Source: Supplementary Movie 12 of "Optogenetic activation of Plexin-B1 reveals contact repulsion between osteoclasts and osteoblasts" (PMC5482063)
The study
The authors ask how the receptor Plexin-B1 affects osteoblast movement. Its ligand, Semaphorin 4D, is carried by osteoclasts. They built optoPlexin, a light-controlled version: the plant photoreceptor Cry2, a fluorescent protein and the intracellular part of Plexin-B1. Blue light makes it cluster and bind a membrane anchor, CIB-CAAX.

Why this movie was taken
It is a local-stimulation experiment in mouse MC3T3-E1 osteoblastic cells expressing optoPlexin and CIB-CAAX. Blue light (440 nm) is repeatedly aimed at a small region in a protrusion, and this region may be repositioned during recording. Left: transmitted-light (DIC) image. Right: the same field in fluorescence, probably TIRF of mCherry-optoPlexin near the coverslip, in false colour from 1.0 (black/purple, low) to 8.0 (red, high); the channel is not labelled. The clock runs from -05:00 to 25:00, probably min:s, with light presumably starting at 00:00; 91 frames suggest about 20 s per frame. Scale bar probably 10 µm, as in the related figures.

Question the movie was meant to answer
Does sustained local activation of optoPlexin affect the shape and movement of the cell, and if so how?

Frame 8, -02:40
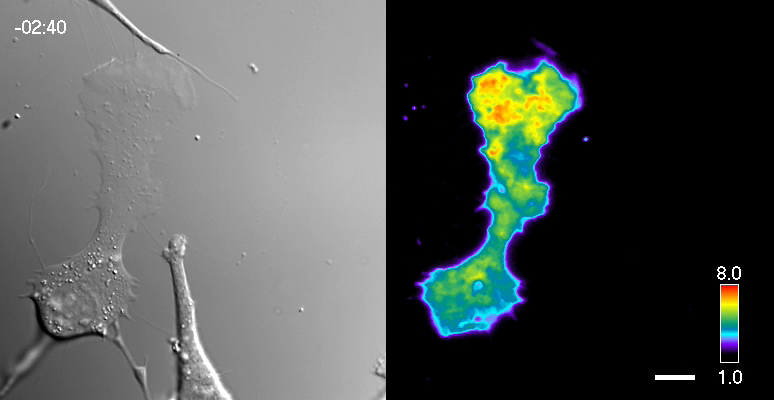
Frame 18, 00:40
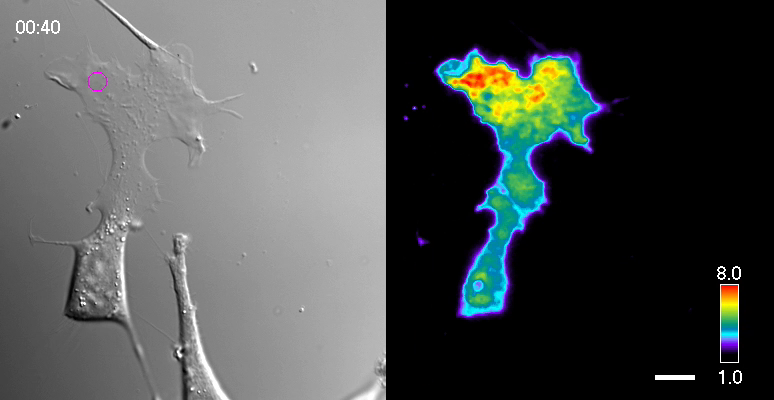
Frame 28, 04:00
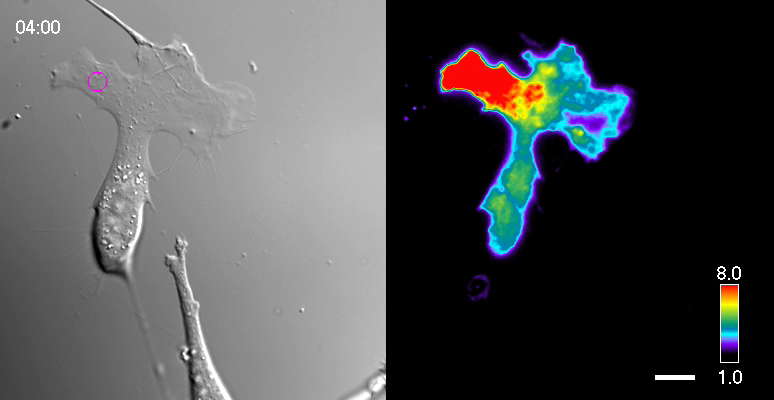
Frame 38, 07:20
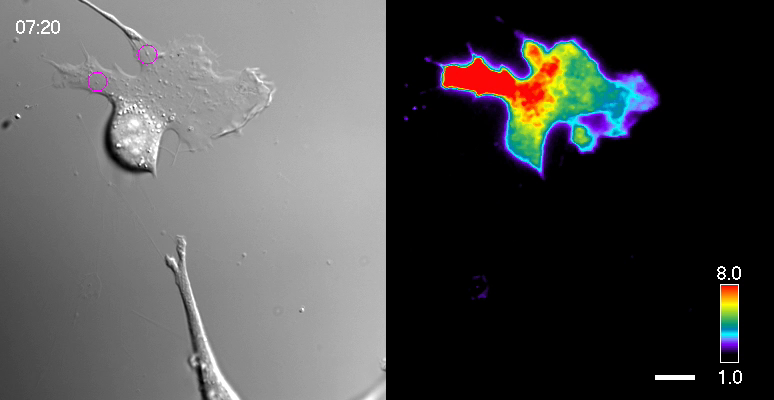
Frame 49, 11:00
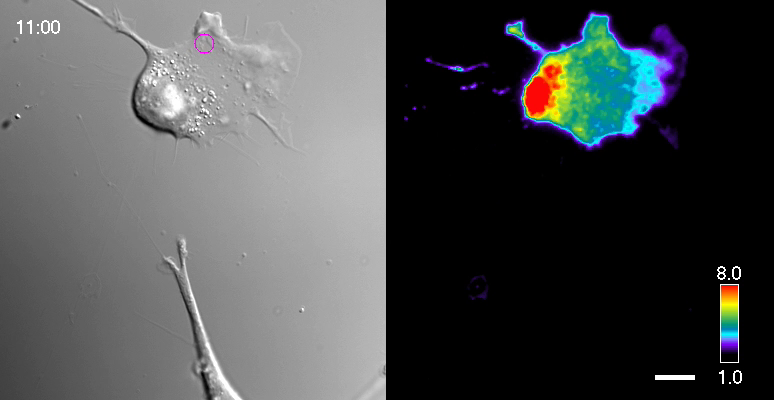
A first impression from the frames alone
The first shed ring was already present under the cell minutes before the rear left it. Seen: a small ring-like detail appears in the rear footprint from about -03:20 and stays at the same coverslip position through the pre-light narrowing to about 01:40. When the body moves off, the faint ring remnant appears at that position by 02:40 and is still detectable late in the movie. The crescent shed at about 12:00-13:00 may also have a precursor: a locally high patch sits at nearly the same place from about -01:00 to 04:00. Inference: the rings would then be pre-patterned ventral contact sites, such as podosome rosette-like structures, membrane around particles or adhesion-bound domains, which the cell peels away from. That argues against membrane balls made only during retraction, as in a simple migrasome account. The first precursor precedes light, so making it does not need optoPlexin activation.

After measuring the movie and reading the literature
One shed membrane ring began as fixed hole
In one cell, a small fixed dark spot under a bone-forming cell, visible from the start of the movie, became the centre of a ring of membrane the cell left behind; what holds the ring there, a speck on the glass or a structure built by the cell, is not settled.

The cause was not testable here: there is no actin, integrin or membrane channel, and the glass under ring 1 was never seen before the cell covered it.

As this osteoblast-like cell moves off, it leaves three small rings or crescents of fluorescent membrane. The first reader proposed that the first one's site already existed beneath the cell. For that ring, 1 of 3, this holds, with a correction: what is visible beforehand is a dark hole in the TIRF footprint, about 2.5 um wide, which the colour table makes look like a ring. It is present in the first frame, five minutes before light, and stays within about 0.5 um while the nucleus slides over it. When the rear leaves, a rim about 5 um across with a central dot remains, the dot about 1 px from the hole. So the hole becomes the lumen. Of three holes followed to uncovering, one left a ring; one that moved and one nearly fixed left nothing. A fixed hole is not sufficient.

The later crescent's precursor is weak: a bright patch matches it well around light onset, then no longer stands out.

The third ring gives a mixed clue. A refractile speck lay on bare glass there before the cell came, and a speck sits in the ring afterwards. But tracking beneath the cell is imperfect, and the covered speck is brighter than its surroundings and shifts about 2 um, unlike the fixed dark hole at ring 1. Covered specks in other movies mostly give no hole either. So membrane caught round something on the glass is plausible for ring 3 and only weakly preferred for ring 1, at about 0.45; a ring adhesion built by the cell is close behind.

Five other movies give no second case, but none shows a fixed hole being uncovered; one has a roughly fixed hole that fades while covered.

Supplementary Figure 16 displays spot and ring unlabelled. Figures 4 and 5, Supplementary Figure 17 and the passages read do not report them. The nearest opened paper shows migrasome sites marked before swelling, on retraction fibres, so early marking does not refute the migrasome family. What remains new is one event in one cell: a fixed ventral hole, present before light, becoming the centre of a shed ring. It argues against a retraction-only origin for that ring and not for the other two. Interest is modest.

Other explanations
(1) Cell-built ventral adhesion (podosome rosette-like or reticular/clathrin type): for, ring 1 is fixed, core-and-rim shaped, about 5 um, precedes light, and no speck was seen there beforehand; ring 2 shows no speck; against, no adhesion or actin marker, one fixed hole of equal early depth left nothing, and a speck preceded ring 3. About 0.35 for ring 1.
(2) Membrane ball made only during retraction (simple migrasome account): for, retraction fibres and shed membrane; rings 2 and 3 lack a secure fixed precursor, so it is not excluded for them; against, ring 1's site is visible minutes earlier and does not sit as a swelling on a fibre. About 0.1 for ring 1. Migrasome sites can be marked beforehand, so early marking does not exclude that wider family.
(3) Vesicle, vacuole or nuclear dent that coincides with the later ring: for, other holes leave nothing; against, ring 1's hole does not follow nucleus or granules and is concentric with the remnant. About 0.08.
(4) Display artefact: the pre-retraction ring look is a colour-table contour, but hole and later ring are real and DIC shows the latter. About 0.02.

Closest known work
NEAREST OPENED: PMC10397319 (opened): PIP5K1A/PI(4,5)P2 and integrin foci mark migrasome sites before swelling. Same: a shed structure's site is marked beforehand. Differs: foci on retraction fibres in NRK cells, not a micron-wide excluded disc under the cell body. What is left as new is only this geometry and sequence, in one event.
PMC7070051 (opened): podosome core and ring, membrane marker enriched around the core; 0.5-2 um, fluid RGD membrane; no shedding in the passages read.
PMC11081009 (opened): migrasomes as part of retraction fibres left behind; no under-body precursor in the passages read.
PMC6940367 (abstract only): forces on viruses/nanoparticles taken up at the ventral side; far smaller particles.
PMC5765046 (abstract only): podosome rosettes, including in osteoclasts; shedding not stated.
PMC9560619 (abstract only): podosome rosettes around IgG disks in frustrated phagocytosis.
No paper found with a ventral hole turning into a shed ring, in a limited search of titles and abstracts.

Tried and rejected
Stage drift (at most 0.15 px). Colour table: conversion showed the pre-retraction ring to be a hole. Whole-mask correlation for ring 1 was weak, as hole and rim differ in size; replaced by a hole statistic, itself top only in F4-18. Remnant diameter in a check invalid (mask filled the box), not used. 'Every fixed hole leaves a ring' rejected: (190,116) leaves nothing. 'A covered speck makes a hole' not supported: the ring 3 speck is bright when covered and specks in other movies mostly give no hole. Correlation of bare-glass with late DIC at ring 3 was near zero (0.02) because the speck had shifted and changed shape; position tracking was used instead. Ring 3's remnant mask fits the earlier patch only off-centre until F47-50 (best shift 2 to 4 px down, 2 to 4 px left). The residue near (56,259) beside another speck could not be traced.

